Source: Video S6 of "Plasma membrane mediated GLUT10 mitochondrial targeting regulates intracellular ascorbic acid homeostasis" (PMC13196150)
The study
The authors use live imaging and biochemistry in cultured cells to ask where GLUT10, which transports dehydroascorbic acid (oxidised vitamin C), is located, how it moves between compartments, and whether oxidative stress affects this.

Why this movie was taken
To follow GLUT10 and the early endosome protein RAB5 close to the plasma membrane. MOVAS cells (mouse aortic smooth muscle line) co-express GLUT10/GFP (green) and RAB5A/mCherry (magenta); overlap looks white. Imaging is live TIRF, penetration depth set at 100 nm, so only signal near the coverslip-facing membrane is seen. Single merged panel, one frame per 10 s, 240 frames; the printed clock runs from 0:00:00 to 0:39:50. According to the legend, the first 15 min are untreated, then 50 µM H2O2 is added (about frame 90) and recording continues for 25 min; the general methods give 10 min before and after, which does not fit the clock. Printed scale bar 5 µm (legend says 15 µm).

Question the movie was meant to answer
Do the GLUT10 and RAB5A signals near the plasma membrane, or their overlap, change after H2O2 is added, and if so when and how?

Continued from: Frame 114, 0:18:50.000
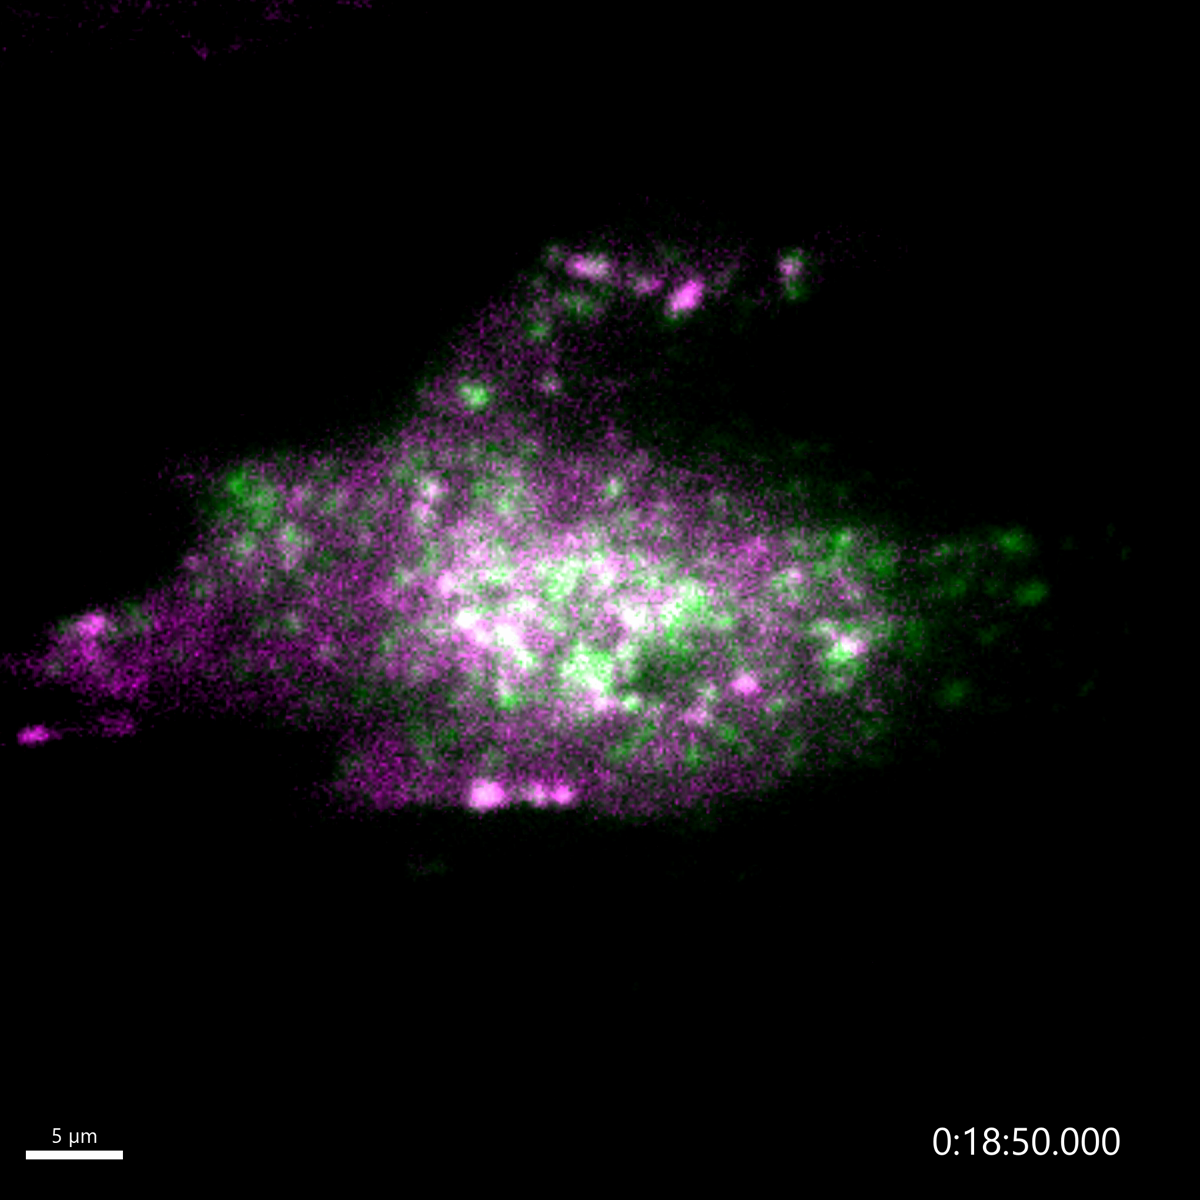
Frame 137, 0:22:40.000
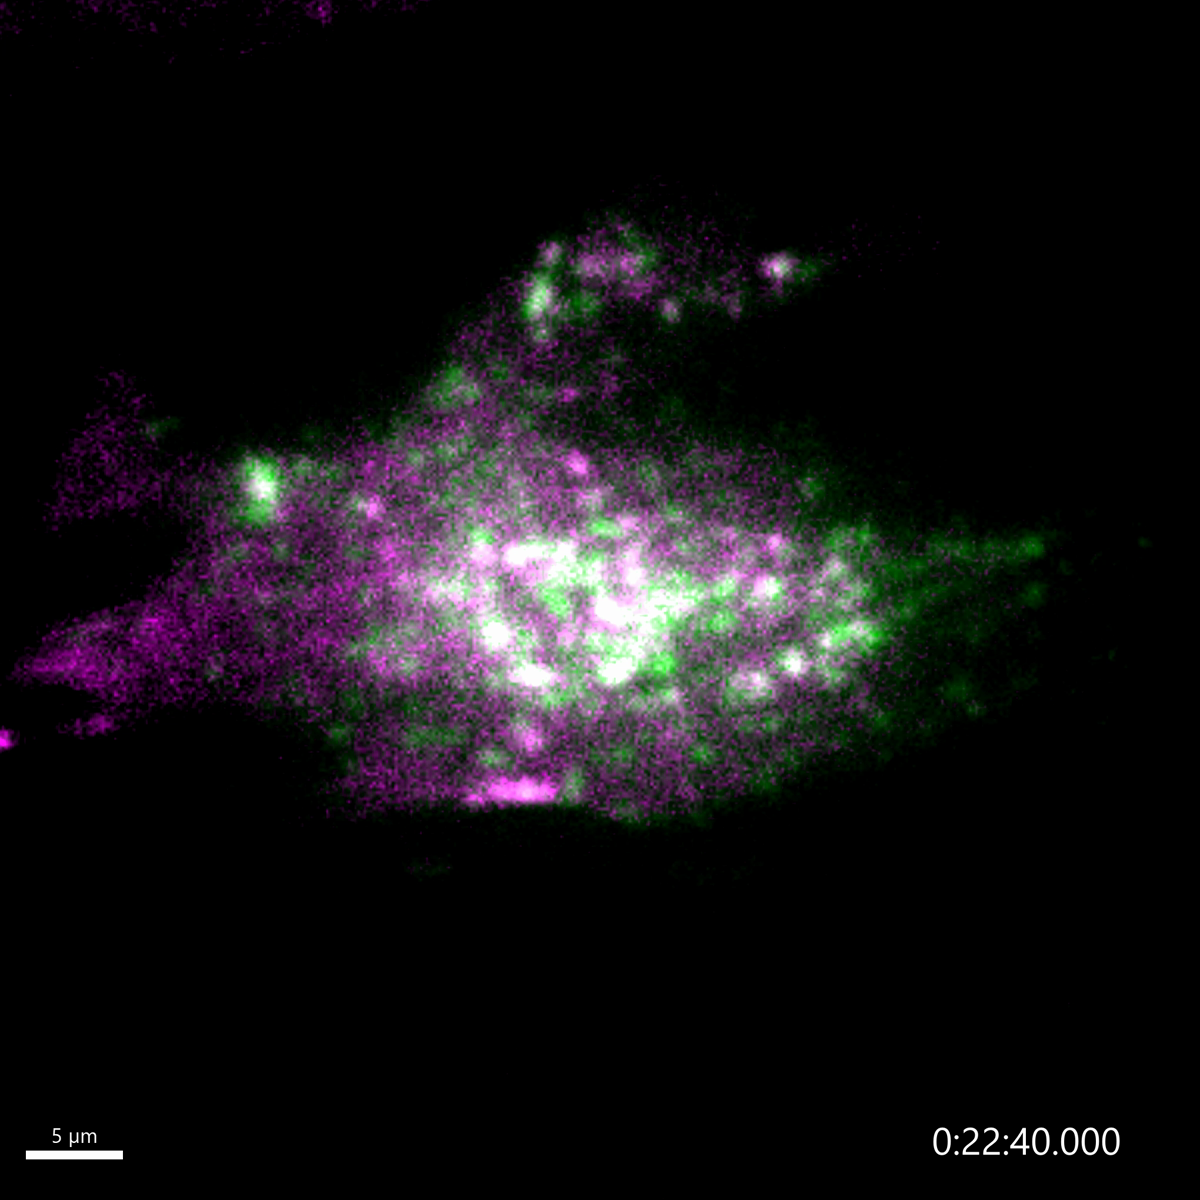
The cell now sustains the high central GLUT10 and RAB5A signal beyond the duration of the compact baseline cluster. By 22:40 bodies carrying both proteins can be picked out within the broad field, yet spots of the two proteins coincide no more often than before peroxide. More of both proteins near the membrane is therefore better supported than greater sharing, and the broadened spots still allow an optical contribution. A GLUT10-rich streak beneath the centre, clear at 21:20, gains RAB5A signal by 22:00, then gives way to rounded, doubly labelled bodies. These carriers may be acquiring RAB5A or docking with early endosomes, though overlap cannot distinguish the two.

A similar change appears farther out: GLUT10 spots at the cell's shoulder condense by 22:00 into one body with a strongly mixed core. Yet RAB5A endosomes on the lower margin join into a bar with comparatively little GLUT10, so clustering does not always bring the transporter in.

From about 20:40 the cell also extends a thin, diffuse RAB5A-bearing sheet beside that shoulder, probably a lamella touching down, while the thicker process trades its RAB5A spot for haze. Changing adhesion therefore remains a partial alternative.

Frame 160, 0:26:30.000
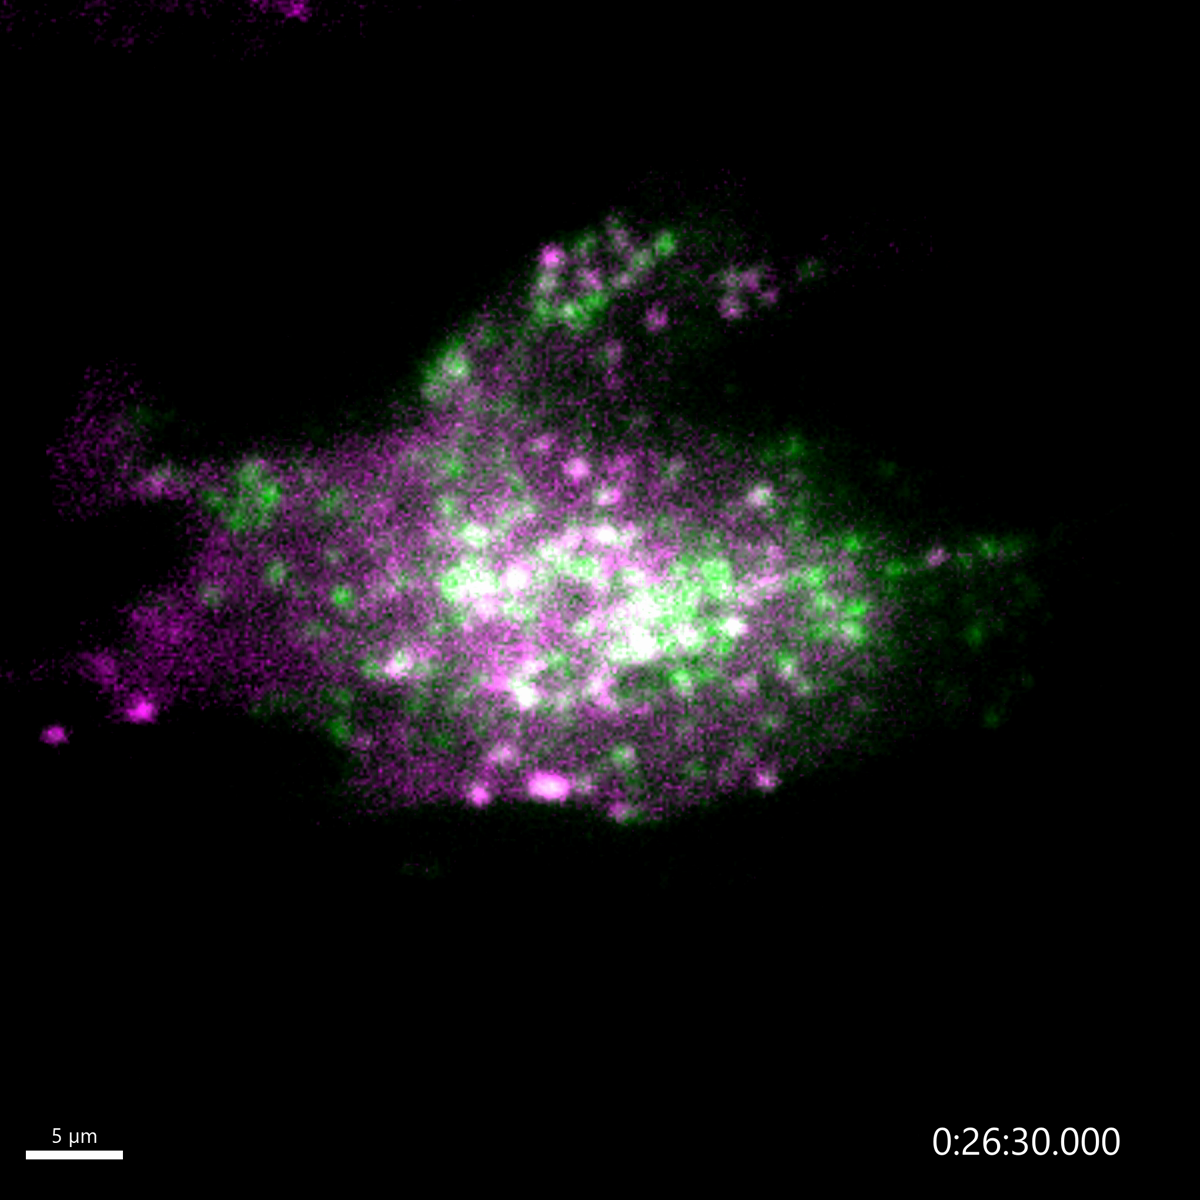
The cell keeps both GLUT10 and RAB5A bright under its centre more than 11 minutes after the legend's peroxide time, outlasting the baseline cluster, but the two signals are no longer rising. GLUT10 peaked near 22:20 and RAB5A levels off, while their spots coincide no more often than before peroxide. The carriers keep rearranging: bright mixed clusters dominate until about 25:50, then loosen into smaller bodies by 26:30, with a GLUT10-rich patch on one flank. One compact, doubly labelled body stays recognisable from 24:40 to at least 25:50, so the two proteins can share or closely adjoin a structure for over a minute. Arrival and departure of carriers probably balance here.

At the shoulder, the condensed body breaks up between 23:20 and 24:00, leaving loose GLUT10-rich spots, so its overlap looks more like reversible docking or packing than lasting entry into early endosomes. The RAB5A bar on the lower margin likewise shortens into a rounded endosome with separate spots nearby, one of them a weak GLUT10 carrier at its side.

The diffuse RAB5A-bearing process also draws back from its tip, probably by retraction or detachment, so changing contact still complicates the peroxide reading.

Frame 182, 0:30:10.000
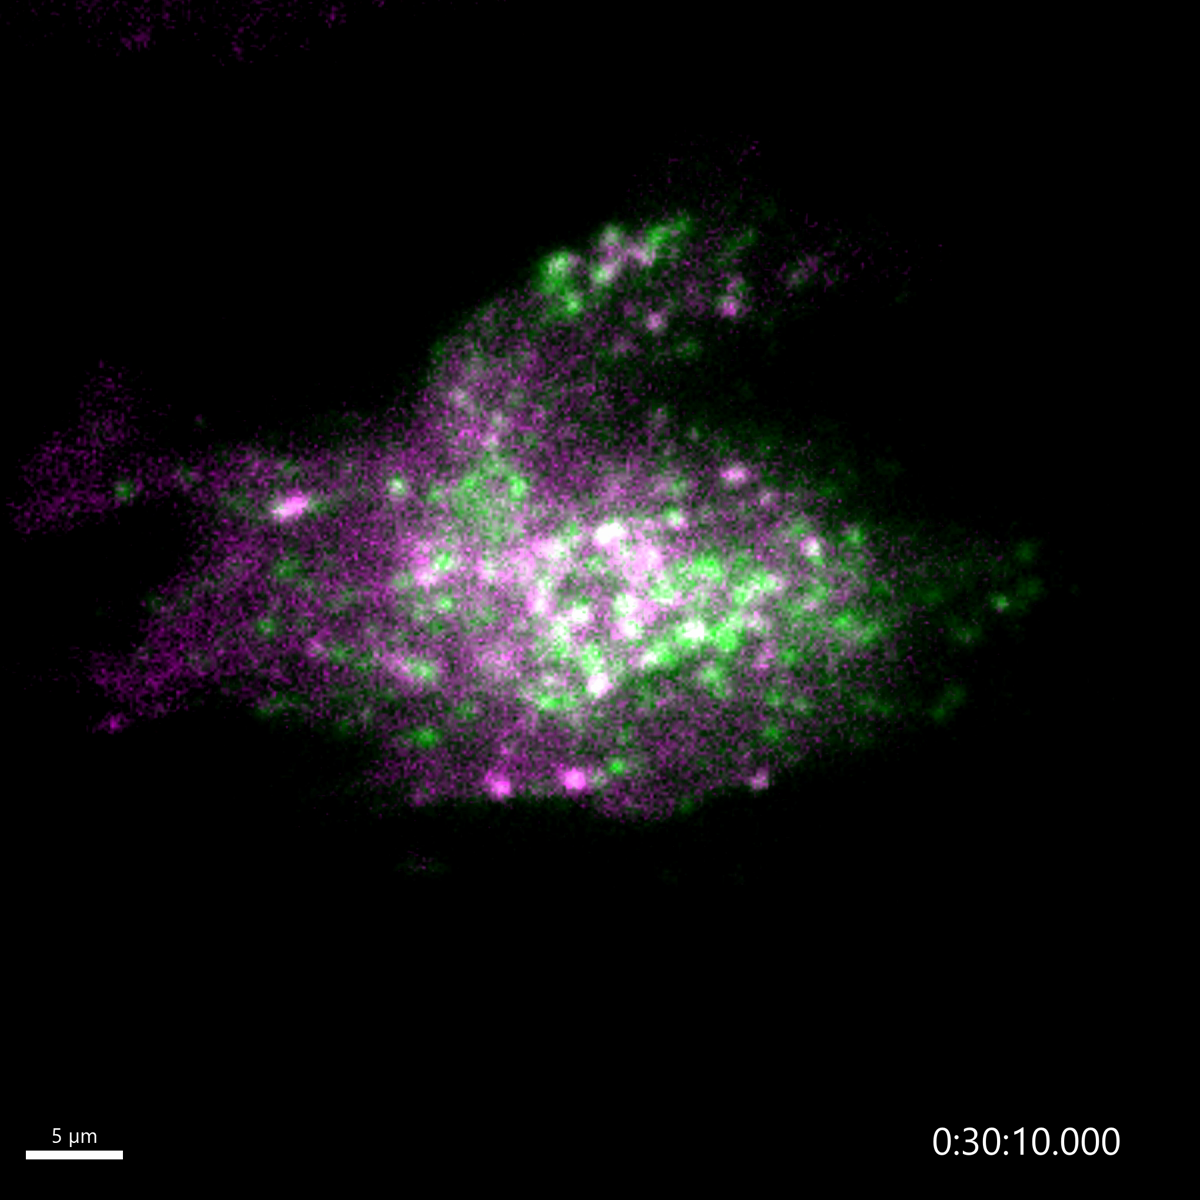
The cell still holds bright GLUT10 and RAB5A under its centre 15 minutes after the legend's peroxide time, but the gathering is now loosening into separate bodies. Dense mixed clusters last until about 27:40. By 29:30 the cluster on the process-bearing side has thinned, leaving an irregular ring of doubly labelled bodies, with GLUT10-rich carriers along the flank toward the tapering end. RAB5A has fallen by over a tenth since 26:30 and GLUT10 a little less, while GLUT10 spots stay equally blurred, so refocusing does not explain the loosening. Some GLUT10 may be leaving RAB5A-positive membranes by recycling or by exchange of RAB5A for later RABs, but neither route is labelled, and carriers could simply be spreading or leaving the TIRF layer.

A loose GLUT10-rich patch with little RAB5A forms beside the centre by 30:10, whereas a bright RAB5A-rich body with some GLUT10 appears at the shoulder. The two brightest RAB5A endosomes on the lower margin persist; the larger has a GLUT10 carrier lying against it rather than within it. Any peroxide effect thus remains selective, more like a dynamic balance than one-way accumulation.

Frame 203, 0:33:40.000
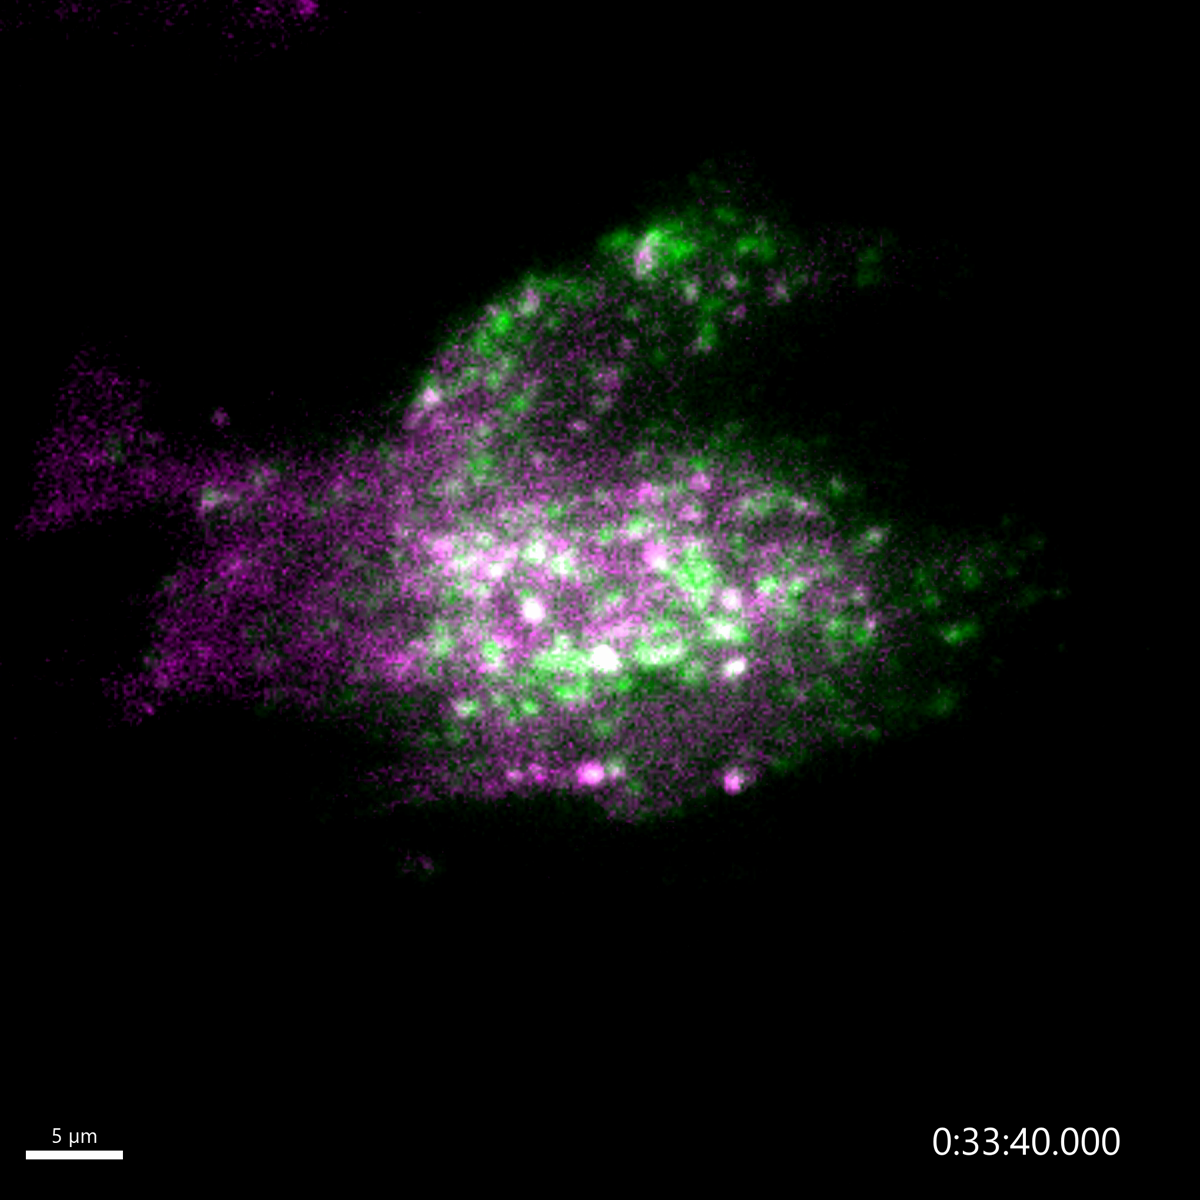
The cell keeps GLUT10 and RAB5A together under its centre about 18 minutes after the legend's peroxide time, but now mostly in separate bodies. A dense mixed cluster re-forms along the lower flank around 32:00-32:30, then opens by 33:40 into a few compact, doubly labelled bodies among GLUT10-rich carriers. This supports continuing exchange rather than steady loss after the peak; the loose GLUT10 patch beside the centre likewise breaks into spots within a minute or so.

GLUT10 carriers also populate the curved outer edge of the upper process, which now carries more GLUT10 near the membrane than earlier. At 33:00 a streak several micrometres long carries both markers along this edge; by 33:40 only separate spots remain. It could be a tubular endosome dividing, or carriers travelling in file. Delivery from the centre is possible, but closer membrane contact could also reveal carriers already there.

The RAB5A body at the shoulder flickers, turning strongly white at 31:10 and dispersing by about 32:00. On the lower margin one of the two RAB5A endosomes fades into small spots, the larger keeps its GLUT10 companion alongside, and another toward the tapering end brightens, so redistribution remains regional.

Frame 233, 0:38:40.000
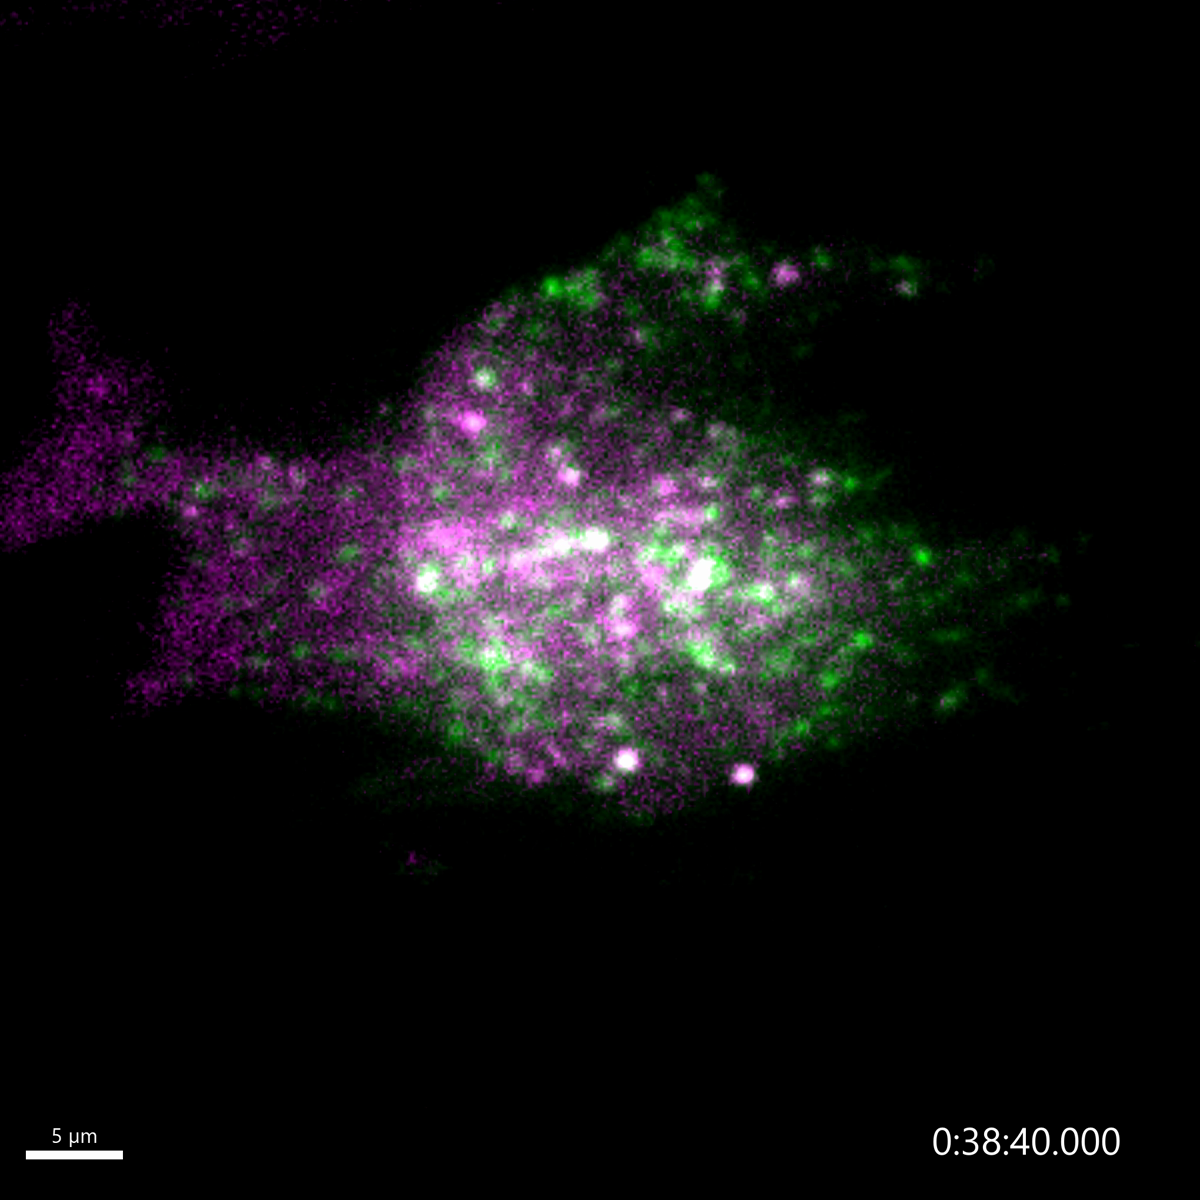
Nearly 24 minutes after the legend's peroxide time, the cell still keeps GLUT10 and RAB5A together under its centre, but fewer bodies are strongly mixed. The lower-flank cluster brightens at 34:30, breaks into compact bodies by 36:10-37:00, then gives way to weaker carriers. Meanwhile, a GLUT10-rich patch toward the tapering end keeps its place and develops a bright mixed core from about 37:00. This suggests RAB5A recruitment or docking of early endosomes, without proving fusion.

The lower margin shows the clearest single encounter. A GLUT10 carrier that has kept company with the large RAB5A endosome touches it by about 35:10, shares one elongated body with it at 35:50-36:20, and by 37:20 leaves one compact, doubly labelled body. Docking followed by fusion fits this sequence, though carriers packed below the resolution limit would look alike. The endosome toward the tapering end also gains GLUT10.

At the shoulder, doubly labelled bodies flare near 34:50 and disperse, while the RAB5A-hazy sheet beside it spreads outward. Small GLUT10 puncta appear along the retracted process's edge, perhaps revealed by renewed contact. Both central signals have fallen close to pre-peroxide levels, while the proportion of coinciding spots has hardly changed.

